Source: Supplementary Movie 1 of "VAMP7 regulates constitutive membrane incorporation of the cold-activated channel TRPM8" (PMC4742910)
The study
The authors use TIRF microscopy, which lights only a thin layer next to the coverslip (characteristic depth 90 nm), together with functional and mouse behavioural tests, to ask how TRPM8 gets to the plasma membrane.

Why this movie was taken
It is part of a survey in which TRPM8 is co-expressed with markers of different cell compartments. HEK293 cells were transfected with TRPM8-mCherry (red) and LAMP1-GFP (green; LAMP1 is generally used as a lysosomal marker). Single merged two-colour panel; overlap looks yellow. The two lasers fire one after the other, 150 ms apart, so a fast structure carrying both labels would show as a red and a green spot slightly offset. The methods give 500 ms between images for time series, at 25 °C, and playback at 5 frames per s; no clock is printed. No drug treatment is mentioned for this movie. Scale bar 5 µm.

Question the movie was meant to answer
How are the TRPM8 and LAMP1 signals distributed near the membrane, do they move, and if so, together or separately?

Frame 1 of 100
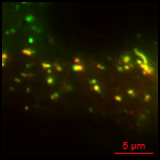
TRPM8 is a tetrameric cation channel opened by cold and menthol, and a cell's cold response depends on how many channels sit in its plasma membrane. Those channels are made in the ER and must arrive in membrane carriers. LAMP1 is a glycoprotein of late endosomes and lysosomes, organelles that motors can haul along microtubules and that can degrade cargo or, in some cells, fuse with the surface. Overexpressed LAMP1 also enters other carriers, so it does not by itself prove a degradative lysosome. TIRF restricts the view to organelles near the basal membrane, and the test is whether the two proteins travel together.

At the start, the HEK293 cells already hold many such organelles there. Most in the central band carry both proteins, in varying ratios, as does a curved tubule about 3 µm long that joins a cluster. TRPM8 also gives a faint diffuse haze, possibly surface channel or out-of-focus pools. One region has LAMP1 puncta with little TRPM8, probably a neighbouring cell expressing little channel. In several pairs the two signals sit side by side, in differing directions, which argues against simple misregistration; movement during the 150 ms laser delay, or adjacent organelles, could explain it. One frame cannot establish motion.

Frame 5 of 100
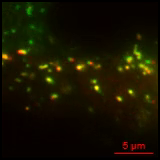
The organelles carrying both proteins are being hauled along, and TRPM8 and LAMP1 travel together. Within about 2 s, a small dual-labelled carrier splits away from the brightest central organelle and runs about 1.5 µm toward the right-hand cluster at roughly 1 µm/s, a speed typical of microtubule motors. This could be fission or the parting of two touching organelles.

TRPM8 leads LAMP1 on this carrier, and also on two organelles moving the opposite way. One of those appears to turn back at the end, and the order of the two signals swaps with it. This supports the delay explanation, with TRPM8 imaged second, so such offsets mostly reflect one moving organelle. A wider-spaced pair near the cluster remains ambiguous.

The long tubule kinks and breaks up into shorter pieces, by fission or by parts lifting out of the thin lit layer. Many lower organelles barely move and may be tethered. An organelle with LAMP1 but little TRPM8 also travels about 1 µm, so TRPM8 is probably not needed for movement.

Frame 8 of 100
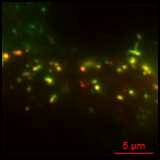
The cell keeps shuttling TRPM8 and LAMP1 together, and the organelles contact one another and change shape as they go. A dual-labelled carrier runs about 1 µm into the brightest central organelle. Within another second the compound has spread into a TRPM8-rich body and a LAMP1-containing arc reaching toward its neighbour. This could be fusion followed by tubulation, or transient contact. The carrier that had split away earlier probably pauses beside that neighbour, then runs on with TRPM8 ahead.

Low in the cell, the TRPM8 signal on one organelle advances first, then LAMP1 fills in as the organelle slows, as the laser delay predicts. The wide pair left ambiguous earlier also heads out of view, so it was probably one fast carrier. In the right-hand cluster, a tubule with both proteins spreads crosswise on a thin stalk.

Below the central organelle, a TRPM8-rich spot appears with little LAMP1: either a distinct carrier, or one that rose into the lit layer after LAMP1 was imaged.

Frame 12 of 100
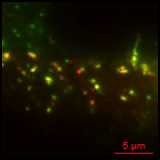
The cell keeps TRPM8 and LAMP1 on the same carriers, which run in bursts and then stop. One dual-labelled carrier enters from the right edge and crosses more than 2 µm between successive images, nominally over 4 µm/s, then stops against two organelles in the right-hand cluster. Docking or fusion cannot be distinguished here. Another crosses the upper central band the opposite way at about 3 µm/s, again with TRPM8 leading. These rates suggest motor-driven transport rather than diffusion. The offsets exceed what steady motion over 150 ms predicts, so bursts or imprecise timing probably contribute.

Low in the cell, an elongated organelle stretches and separates. Its leading part runs about 1.5 µm and stops, where the two signals largely realign, which fits fission or two touching organelles parting. The TRPM8-rich spot noted earlier also slows and shows some LAMP1, so it was probably a dual-labelled, TRPM8-rich carrier. The brightest central organelle now moves left with LAMP1 beside it, either lagging or on a separate neighbour. The crosswise tubule collapses into line with its stalk.

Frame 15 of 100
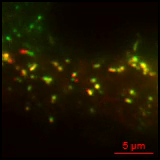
The cell keeps TRPM8 and LAMP1 together as organelles start, stop and reverse. A small dual-labelled carrier in the upper central band runs about 1.3 µm, then returns almost to its starting place; TRPM8 leads both ways, so the signals swap order. Reversal could reflect competing kinesin and dynein or a switch of tracks. The brightest central organelle halts and its signals largely realign, favouring lagging LAMP1 over a neighbour. A smaller carrier approaches its underside at about 1.2 µm/s.

In the right-hand cluster, a dual-labelled organelle stretches away and stops about 1.3 µm from the remaining pair. If it is the recent arrival, the contact was transient; fission after brief fusion remains possible. The tubule's stalk separates from its body, by scission or by lifting out of the lit layer.

At upper left, a nearly still organelle abruptly shows TRPM8 about 1 µm ahead of LAMP1, suggesting a sudden burst, although a splitting tubule could look similar.

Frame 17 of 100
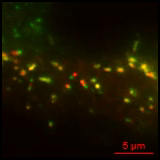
The cell keeps moving TRPM8 and LAMP1 together, with pauses giving way abruptly to runs. A bright central organelle creeps at first, then jumps about 1.3 µm in one interval, nominally 2-3 µm/s, and stretches out with TRPM8 ahead. It ends where a small dual-labelled carrier had just been, so the two may now overlap. The upper-left organelle closes its wide offset, then runs on with TRPM8 leading, which favours one carrier moving in bursts over a splitting tubule.

Between these, another pair swaps signal order almost in place, probably a reversal, although crowded carriers make identities uncertain. The touching pair beside the right-hand cluster draws apart, while the central three-lobed organelle straightens into a rod, perhaps under motor tension.

The small carrier that had turned back loses TRPM8 signal before LAMP1, then disappears. Leaving the lit layer is likely; no spreading signal indicates fusion with the plasma membrane, though a brief event could be missed.

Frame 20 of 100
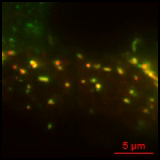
The cell keeps delivering dual-labelled carriers to other organelles, where they stop. The fast central carrier runs about 2 µm over two intervals with TRPM8 ahead, then halts beside an upper-central organelle, and its signals realign. The upper-left carrier also slows and realigns. Both strengthen the view that offsets reflect movement during the laser delay.

On the left, a TRPM8-bright organelle, with LAMP1 behind it, reaches the bright short rod within one interval. The two then form a compact, still two-lobed body carrying both proteins, so docking or early fusion is possible. Its origin was not captured.

The bright central organelle that had jumped and stretched now realigns, then abruptly shrinks to a small dual-labelled remnant. Most of it probably ran off or left the lit layer; no spreading signal suggests release into the plasma membrane. A small carrier probably also leaves the right-hand cluster, while the LAMP1-rich tubule above it bends into an arc, carrying little TRPM8.

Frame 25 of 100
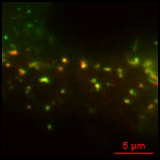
The cell keeps TRPM8 and LAMP1 on the same carriers as pauses alternate with short runs. One member of a touching pair in the upper band, left of centre, brightens in TRPM8, runs about 1 µm away, then turns back within a frame or two toward its nearly still partner; TRPM8 leads both ways. Two organelles below it, paused until now, each run about 1 µm or less in the same direction, then largely realign. They may follow similarly oriented tracks.

The small remnant of the bright central organelle probably moves on to the central touching pair, which briefly becomes a continuous rod and then two bodies again. A carrier with TRPM8 ahead then appears beyond the pair. Pass-through or exchange could explain this; identity is uncertain.

The bright compact body on the left stays intact for about 1.5 s, while a faint thin strand with both signals appears beside it and reaches about 2.5 µm. It then dims and spreads into a short, uneven streak. Most of it probably left the lit layer or tubulated; no clear diffusing cloud indicates membrane fusion. The LAMP1-rich arc straightens and fades, while the right-hand cluster loosens.

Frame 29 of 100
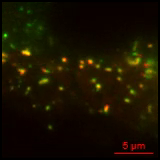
The cell keeps bringing carriers with both proteins to and along its basal side. Below the central pair, an organelle appears where little was visible: TRPM8 shows faintly first, then brightens as LAMP1 joins over about 1.5 s. It probably rose into the lit layer while moving, though fast sideways entry is possible. It stays compact, so nothing indicates fusion with the plasma membrane.

At upper left, the elongated organelle runs about 1.7 µm, briefly near 2 µm/s with TRPM8 ahead, then stops and its signals realign, again as the laser delay predicts. The carrier that emerged beyond the central pair probably runs on at a similar speed and ends, dimmer and realigned, beside a nearly still organelle.

The upper-central bright organelle resolves into three bodies, one about 1 µm away; both fission and separation of touching organelles fit. The left streak disappears, leaving a faint LAMP1 spot. A small dual-labelled carrier appears between that streak and the pair left of centre, rests above the three-lobed organelle with its signals aligned, then sets off again with TRPM8 about 0.3 µm ahead.

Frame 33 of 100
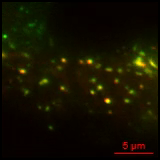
The cell sends a carrier out of a touching pair in the upper centre, left when the bright organelle there resolved into three bodies, again with TRPM8 and LAMP1 together. The lower member disappears from this pair as TRPM8 shows about 1.5 µm further on; LAMP1 then trails TRPM8 widely, and both realign beside two organelles lower down. If this is one carrier, it covers about 3.5 µm in roughly 1.5 s, a motor-like speed. The bright organelle that had appeared below slows after moving almost 1 µm and realigns, supporting the view that it was travelling as it came into view.

In the right-hand cluster, the curved organelle gathers into a brighter dual-labelled body with a TRPM8-rich tail. Compaction, merging with a neighbour or rising closer to the membrane could explain it; a momentary focus dip does not, because the gain outlasts it. A tubule carrying both proteins arrives alongside.

At upper left, the bright organelle abruptly gives way to a faint LAMP1-richer streak. Departure from the lit layer is likely; no clear spreading TRPM8 cloud indicates membrane fusion.

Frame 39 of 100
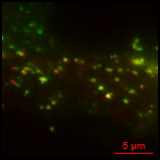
The cell clears several carriers from its basal layer while others set off, still with TRPM8 and LAMP1 together. The bright upper-central organelle stays almost still for about 1.5 s, then shows LAMP1 with hardly any TRPM8, and one image later is gone. Leaving during the laser delay, after LAMP1 was imaged, explains this better than selective TRPM8 release; no spreading signal indicates membrane fusion, though a brief event could be missed. The carrier that had come down from the upper-central pair rests for about 1 s beside its two new neighbours, which stay put, then runs on about 1.3 µm, TRPM8 leading, and fades. Its stop was therefore transient, and the fading fits transport deeper into the cell.

The bright organelle below drifts upward and puts out a short arm carrying both proteins that lasts at least 1 s, possibly a tubule or a touching neighbour. In the right-hand cluster, the main body dims and broadens, while a LAMP1-rich organelle meets the lower end of a lengthening tubule, making a hook.

At left, the TRPM8-bright organelle stretches and gives way to several pieces, and two carriers head outward with TRPM8 widely ahead, suggesting fast bursts.

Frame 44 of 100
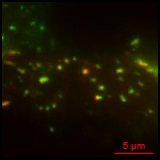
The cell brings separate carriers together while parting others, still with TRPM8 and LAMP1 in company. In the right-central area, one organelle stays still for about half a second, stretches toward its neighbour with TRPM8 ahead, then forms a compact, brighter body with it that lasts at least 1 s. Stable docking or fusion both fit.

The bright organelle below moves about 1.3 µm, TRPM8 leading. The arm noted earlier stays behind as a small, nearly still spot, favouring a touching neighbour or a pinched-off fragment over a persisting tubule. The organelle's signal offset exceeds what its average speed predicts, so bursts or uneven protein distribution may contribute.

Centrally, a faint, broad TRPM8 patch sharpens into a bright, TRPM8-rich organelle within one interval, probably rising into the lit layer. At the left edge, another TRPM8-rich organelle arrives and barely moves for 2 s, so some ratio differences are not motion artefacts.

The hook shortens into a rod, and the right-hand cluster's main body elongates.

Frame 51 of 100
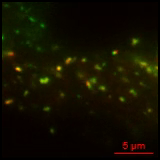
The cell exchanges small carriers between its basal organelles while others turn or leave the lit layer. In the lower right-central area, a LAMP1-rich piece with little visible TRPM8 parts from an organelle and runs at about 2 µm/s to a brighter neighbour. A streak then bridges that neighbour and the next organelle, suggesting brief contact and onward passage, though content transfer cannot be shown.

The compact body formed earlier mostly runs off, TRPM8 ahead, to the upper-central organelle about 2 µm away. Its docking or fusion was therefore not lasting. Near the upper cell edge, a carrier arrives with TRPM8 leading, halts and realigns; TRPM8 then shows on the opposite side, probably a reversal beginning.

The bright TRPM8-rich central organelle gives way to a dim patch that persists without clearly spreading. Sinking deeper fits best, but brief membrane fusion is not excluded. The bright lower organelle turns, slows and stretches beside a neighbour; its TRPM8-rich end persists despite slow movement, suggesting genuinely uneven protein distribution or two joined bodies.

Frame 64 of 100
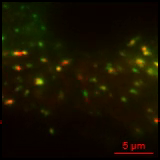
The cell compacts one LAMP1-rich organelle while others run, stop or leave the basal layer. Left of centre, the lobed body gathers over about 3 s into a compact, brighter one that lasts at least 3 s more. Fusion of touching members, rounding up or reorientation all fit. TRPM8 brightens on many organelles in the last image only, while LAMP1 does not; the TRPM8 haze had already risen about 3 s earlier, also in the cell-free area. Both are frame-wide imaging changes, so channel recruitment cannot be inferred.

The bright lower-central organelle keeps going in the same direction for about 1 µm, onto the dim TRPM8 patch, pauses for about 1 s, then fades until only a faint patch remains, without a clear spreading cloud, so departure from the layer remains likeliest. A carrier with TRPM8 ahead leaves the upper-central site. The carrier near the upper edge shifts toward the side where TRPM8 had appeared, realigns and stalls for several seconds, supporting the suspected reversal; it then creeps about 0.5 µm and nearly disappears.

Dual-labelled organelles gather above the right-hand cluster, and at far left two organelles end up bridged by a TRPM8-rich streak, suggesting contact or a passing carrier. Centrally, TRPM8 now sits almost 1 µm from LAMP1, probably a new fast run.

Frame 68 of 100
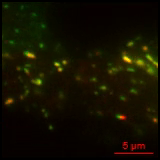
The cell brings new carriers into its basal layer and delivers others to waiting neighbours, with TRPM8 and LAMP1 still together. Beside the right-hand cluster, TRPM8 appears alone as a short streak; half a second later both proteins mark a bright organelle almost there. It probably rose into the lit layer, or rushed in, after LAMP1 was imaged. Its compact shape gives no sign of membrane fusion.

The central fast run probably continues as a faint carrier that brightens low in the cell, TRPM8 leading: about 5 µm in 2 s, though identity is uncertain while it is dim. At left, another carrier runs about 1.7 µm, stops beside two organelles and realigns, yet the three stay distinct, favouring docking over fusion. The bridged pair becomes one moving rod for about 1 s, then shortens; below it, a stretched organelle parts into two.

TRPM8 brightness falls back on several organelles within one image, supporting a transient imaging change rather than recruitment. Near the right edge, a LAMP1-rich tubule extends between organelles.

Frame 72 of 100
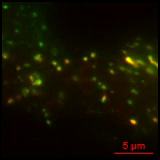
The cell brakes one carrier and launches another, with TRPM8 and LAMP1 still together. Low in the cell, the bright carrier covers about 1 µm in the first interval, then slows steadily to near rest. Its signals close up as it slows, so most of its wide offset came from motion in the laser delay, as in earlier stops.

To its left, a dim organelle creeps for about 1 s, brightens slightly, then probably becomes the bright, stretched carrier seen about 1.4 µm away half a second later, TRPM8 ahead. It slows beneath two touching organelles. A motor run that also lifts it into the lit layer would fit.

In the upper centre, a faint organelle brightens, and a second appears nearby already aligned and compact, probably having risen toward the membrane; neither spreads as fusion would.

At left, the stretched organelle runs about 1 µm and rounds up, while dual-labelled pieces gather around the bright body below it, making a lobed arc: clustering or tubulation, with fusion unproven.

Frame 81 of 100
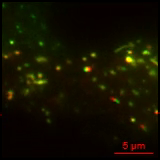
The cell sends dual-labelled carriers out and back again, TRPM8 and LAMP1 still together. The organelle that had slowed beneath the two touching ones reaches them, rests for at least 1.5 s with its signals aligned, then leaves the other way with TRPM8 widely ahead. By the end the signals have swapped order, so it has probably turned back again. Its contact was therefore transient.

Centrally, TRPM8 appears faintly by itself, brightens, and is joined by LAMP1 within about 1 s; the pair then runs on with TRPM8 leading. Rising into the lit layer while moving fits, as before. Low in the cell, the bright carrier restarts, dims and stretches, then parts: one compact piece sits near its earlier resting place while a fainter one, TRPM8 nearer the first, probably heads back too. Fission or separating neighbours both fit.

At left, the lobed arc opens into a rod and separate bodies, favouring clustering over one continuous tubule. Above the right-hand cluster, a thin tubule carrying both proteins lengthens to over 2 µm.

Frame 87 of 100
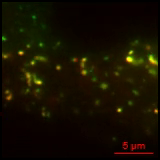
The cell stops several runs, turns others around, and still moves TRPM8 and LAMP1 together. Low in the cell, the compact carrier runs about 2 µm with TRPM8 ahead, then rests and realigns; its fainter companion vanishes, so its return is unconfirmed. The carrier suspected of reversing from the touching pair does run back, closing its wide offset as it slows and dims.

Centrally, the bright carrier advances about 0.5 µm and turns, swapping signal order. One upper-central organelle moves leftward to its neighbour, and a dual-labelled carrier then appears beyond, probably having passed by. The remaining body ends linked to the bright carrier by a short dual-labelled strand, either a tubule or touching organelles.

A dim LAMP1-rich rod with weak TRPM8 travels at roughly 1 µm/s into a nearly still neighbour, forming a rounder body; fusion and close docking both fit. Above the right-hand cluster, the long tubule shortens and disappears within about 1 s, by retracting or leaving the lit layer.

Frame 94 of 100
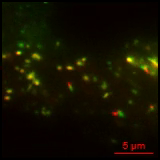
The cell sends carriers out and pulls them back, with TRPM8 and LAMP1 still together. The low carrier that had been resting runs toward the lower edge, TRPM8 ahead, as TRPM8 from a probable second carrier appears about 2 µm beyond it. Within a second both show TRPM8 on the opposite side, consistent with reversal. They then form one elongated body, which shortens before TRPM8 shoots off sideways about 0.75 µm ahead of LAMP1. Brief fusion or close contact both fit.

From the central linked group, a carrier emerges, runs sideways and realigns as it slows near a still organelle; the group's lower member lies apart. Another carrier appears low in the cell and is soon running at about 2.5 µm/s.

In the right-hand cluster, a faint streak reaches the main body and a dual-labelled carrier shows beyond it, pauses aligned, then restarts with TRPM8 leading. Pass-through is likely, though the small organelle that disappeared from above the body could be its source.

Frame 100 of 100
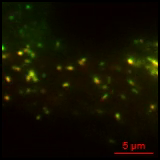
The cell is still running, turning and parting TRPM8-LAMP1 carriers as the movie ends. Low in the cell, the elongated body separates: one carrier runs off about 1.5 µm and dims while a bright partner remains, so their joining was transient. The central carrier shifts little while its signal order swaps repeatedly, as brief back-and-forth pulls by opposing motors would produce. At far left, an organelle runs about 1.5 µm with TRPM8 ahead, then stops and realigns.

At upper left, a LAMP1-rich organelle with only a little TRPM8 brightens and runs about 2 µm to the edge, probably rising in the lit layer. It lies over the neighbouring cell that shows little TRPM8, so it probably reflects that cell's low expression rather than sorting. A faint LAMP1-rich piece also parts from the left cluster.

Overall, the proteins mostly travel together in this movie. No convincing spread of TRPM8 into the plasma membrane was captured, and LAMP1 overexpression leaves the carriers' identity open.

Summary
The cell carries the cold channel TRPM8 in mobile organelles that mostly also contain LAMP1. At the start (0 s), many dual-labelled puncta and a tubule lie near the basal membrane. Within the first 2 s and then throughout, carriers run at roughly 1-4 µm/s, then stop, often beside other organelles; this is probably microtubule-motor transport, though no track is visible. TRPM8, imaged second, usually leads during runs, and the two signals realign at stops (8-9.5 s, 33.5-35.5 s). Some carriers reverse and swap signal order (5.5-7 s, 38-40 s). Organelles also touch, part and change shape: a bridge between neighbours near 24 s is brief, while a left-hand body compacts for seconds (25-31.5 s). Others vanish from or appear in the lit layer, as at 18.5 and 33.5 s, without a convincing spread of TRPM8 into the plasma membrane. Stepwise changes in TRPM8 haze also occur outside the cells, so they are not recruitment. By 49.5 s, after much rearrangement, the cell still holds a similar mixed population. Whether these carriers supply the surface is not shown.

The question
Near the membrane, TRPM8 and LAMP1 are concentrated mainly in the same puncta, rods and tubules, with varying ratios and a weak TRPM8 haze. About 90% of TRPM8 spots have LAMP1 within 0.3 µm, against 7% when one signal is mirrored; about 80% of LAMP1 spots in the main region have TRPM8. In the paper's companion movies, TRPM8 tagged in two colours overlaps to a similar degree, while TRPM4 overlaps TRPM8 little more than by chance. Many organelles move, others barely do, and the two proteins mostly travel together. Frames 66-72 show a wide offset closing as a carrier stops; the two-colour TRPM8 control shows the same lead, so such offsets come mainly from the laser delay. LAMP1-rich puncta at upper left, probably in a neighbouring low-TRPM8 cell, are an exception, and show that LAMP1-GFP leaking into the TRPM8 channel does not explain the overlap. The movie answers co-distribution and co-movement clearly. It answers only partly what the carriers are, because LAMP1, especially overexpressed, does not prove degradative lysosomes (LAMP-bearing carriers are also known, PMC8186482), and it does not demonstrate delivery to the surface.

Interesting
1. Carriers repeatedly reverse, sometimes almost in place (frames 12-15, 77-81, 94-100). Opposing kinesin and dynein could let the cell hold a patrolling pool of channel; purified vesicles carrying both motors pause and reverse without regulators (PMC10662051). Reversal is fairly certain for the clearest carriers; the mechanism is a guess. Simultaneous two-colour tracking with labelled microtubules, nocodazole and motor knockdown would test it.

2. Some organelles keep a TRPM8-rich or LAMP1-rich character while slow or still (frames 40-51). This could reflect cargo sorting or different carrier classes; depth could also contribute, and for the upper-left organelles unequal expression is likelier. I am moderately sure the differences are real. Endogenous tagging, together with Rab7, VAMP7 and acidity markers, would help.

3. Carriers stop beside organelles, sometimes form one body, then part again (frames 33-37, 41-46, 91-100). This could be contact, or brief fusion exchanging TRPM8, as late endosomes and lysosomes are known to do with other cargo (PMC5026700). I am confident of close association, not of transfer. Photoactivating TRPM8 in one organelle and following its partner would distinguish them.

